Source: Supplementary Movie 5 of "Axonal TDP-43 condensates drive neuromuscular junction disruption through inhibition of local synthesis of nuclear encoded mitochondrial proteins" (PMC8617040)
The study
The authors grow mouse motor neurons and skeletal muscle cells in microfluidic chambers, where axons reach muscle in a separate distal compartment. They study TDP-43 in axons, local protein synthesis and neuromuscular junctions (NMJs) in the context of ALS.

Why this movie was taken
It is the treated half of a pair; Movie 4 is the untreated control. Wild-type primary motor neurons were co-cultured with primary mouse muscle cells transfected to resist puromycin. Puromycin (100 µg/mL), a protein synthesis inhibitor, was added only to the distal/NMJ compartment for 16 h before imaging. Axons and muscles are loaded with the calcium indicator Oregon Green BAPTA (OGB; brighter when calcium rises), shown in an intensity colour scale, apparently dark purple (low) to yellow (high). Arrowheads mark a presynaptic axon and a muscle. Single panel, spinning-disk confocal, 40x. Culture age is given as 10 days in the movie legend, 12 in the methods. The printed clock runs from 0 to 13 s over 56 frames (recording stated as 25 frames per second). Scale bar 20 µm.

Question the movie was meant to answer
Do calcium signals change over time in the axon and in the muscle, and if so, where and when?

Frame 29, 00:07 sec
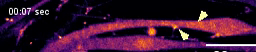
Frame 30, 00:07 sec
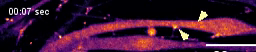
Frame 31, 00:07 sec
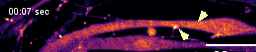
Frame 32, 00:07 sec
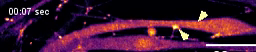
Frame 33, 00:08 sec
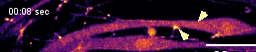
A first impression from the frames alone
Full muscle calcium transient alongside axonal activity, in the file labelled as locally translation-blocked. Seen: the marked myotube brightens along its whole visible length within one image, stays high for about a second and recovers, while axons around it also brighten. By its label, this culture's axons had 16 h of distal puromycin, which was expected to weaken the junction. Inference: the treated and control files were exchanged, this junction escaped the block, existing terminal proteins last longer than 16 h, or the muscle fired on its own. The earlier notes say the legend describes an unresponsive muscle, which favours an exchange. The explanations differ greatly in meaning, so the label should be settled first.

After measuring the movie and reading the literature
"Treated" nerve–muscle movie is the untreated control, swapped
The muscle in the movie labelled as drug-treated really does light up with its nerve fibres, but the paper's own Figure 6f shows this same cell as the untreated control and shows the cell from the "control" movie as the treated one, so the two movie files were very probably exchanged and there is no sign here of a junction escaping the drug.

In this culture, motor axons reach muscle in a separate chamber. The authors ask whether blocking protein synthesis in the axon endings silences the junction. The file labelled as puromycin-treated shows the opposite of its legend: the marked muscle responds. One limit comes first: raw metadata was not available, so the true treatment is inferred from the figure and legends.

The response is real, though it is one event in one of two measured myotubes. After 28 flat frames, the whole visible length of the upper myotube brightens in frame 29, peaks in frame 31 at 29 to 48% above baseline, and has lost at least 90% of the rise by frame 36. The myotube below shows no such event, the image does not shift, the background stays at zero and no frames repeat. One axon clear of the muscle starts in the same frame as the muscle; another branch and the stalk of the marked fork light three frames later. At about four frames per printed second, the movie cannot say which cell fired first or whether the axon drove the muscle.

The paired file, labelled untreated control, shows the reverse. Its axons rise by 59 and 150%, but the myotube marked in the figure changes by a median of 2.4%, against 39% for the responding one. Its small rise lies along edges where active axon strands run; the core stays nearly flat wherever it is wide enough to measure. Each file fits the other's legend.

Figure 6f agrees. Its "No Puro" row is the cell in the Movie 5 file, recognisable by the arched shape, right-hand swelling, round bright body and forked terminal. Its "Puro 100 µg/mL" row is the field in the Movie 4 file, recognisable by the thin crossing axon (compared with 4, 24). The match is by eye. Figure 6g plots a muscle spike in the control trace only, and the text uses the pair to support fewer active muscles after treatment.

So two of two files match the opposite label, and the simplest account is that Movies 4 and 5 were exchanged. If the figure were wrong instead, both legends would be wrong too. I found no published correction.

What remains is ordinary. Synchronised axon and myotube transients, and spontaneous myotube transients, are known in this kind of chamber (PMC4359927). Even a truly treated responder would not be new, since Figure 6h plots about a quarter of muscles still active after puromycin. Reusers should read these two movies with their labels reversed.

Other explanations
Movie files correct and the Fig. 6f rows swapped instead: about 2%. Both movie legends would then also describe the wrong behaviour. Only raw metadata could exclude it.
This junction escaped the block, or terminal proteins outlast 16 h: below 1% as an account of this recording, because it requires the culture to be treated. It does happen generally: Fig. 6h shows about a quarter of muscles still active after puromycin, chambers from about 5 to 55% (read from the plot).
Spontaneous muscle firing: perhaps 5-10%, independent of the label question. For: one event only; two axon areas light 3 frames after the muscle; muscle and first axon start in the same frame, so order is unresolved; spontaneous myotube transients occur in this culture system (PMC4359927). Against: coincidence with the axon event and a silent neighbouring myotube.
Imaging artefact: not supported.

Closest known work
PMC8617040 (source, opened): same cell and event, shown as untreated in Fig. 6f; only the movie file's label differs. Nothing biological is left as new.
PMC4359927 (opened): the nearest independent paper. Compartmentalised motor neuron and mouse myotube co-culture; calcium transients synchronised between axon and innervated myotube, abolished by TTX on the neuronal side; spontaneous transients in non-innervated myotubes. Same kind of event; no translation block, Fluo-3 instead of OGB.
PMC5593883 (opened): stimulating a small patch of a C2C12 myotube gives a whole-cell calcium rise by spreading depolarisation. Same whole-cell rise; no neurons.
PMC10233987 (opened): review by the same authors; passages read mention no exchange. A search for a correction found none (open PMC only).

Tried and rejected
Flicker, drift, repeated frames, display scaling: rejected. Propagating wave along the myotube: not resolved. "Muscle leads axon": not claimed; one axon starts in the muscle's frame, others 3 frames later, and the fork overlaps muscle.
Against my reading at first: two areas on the middle myotube of Movie 4 rise +4-5% (z 3 and 6), and 19% of its sampled pixels rise more than 10%. Row by row, the rise sits on the edges: the lower edge at all six segments, and at x90-108 also the upper edge (+18%). The core stays within about 2% wherever clear core rows exist (x90-185); beyond x195 the myotube is only a few rows thick and its upper rows change less than 1% (one edge row at x220-240 gives +8%). This fits overlying axons better than a muscle response, but a small local muscle rise at the edge cannot be excluded.
The jump in Movie 4's left myotube at frames 24-51 is the arrowhead graphic.
Clock against the stated 25 fps: about 4 frames per printed second. Whether the file is subsampled or slowed is unsettled, so durations are provisional.

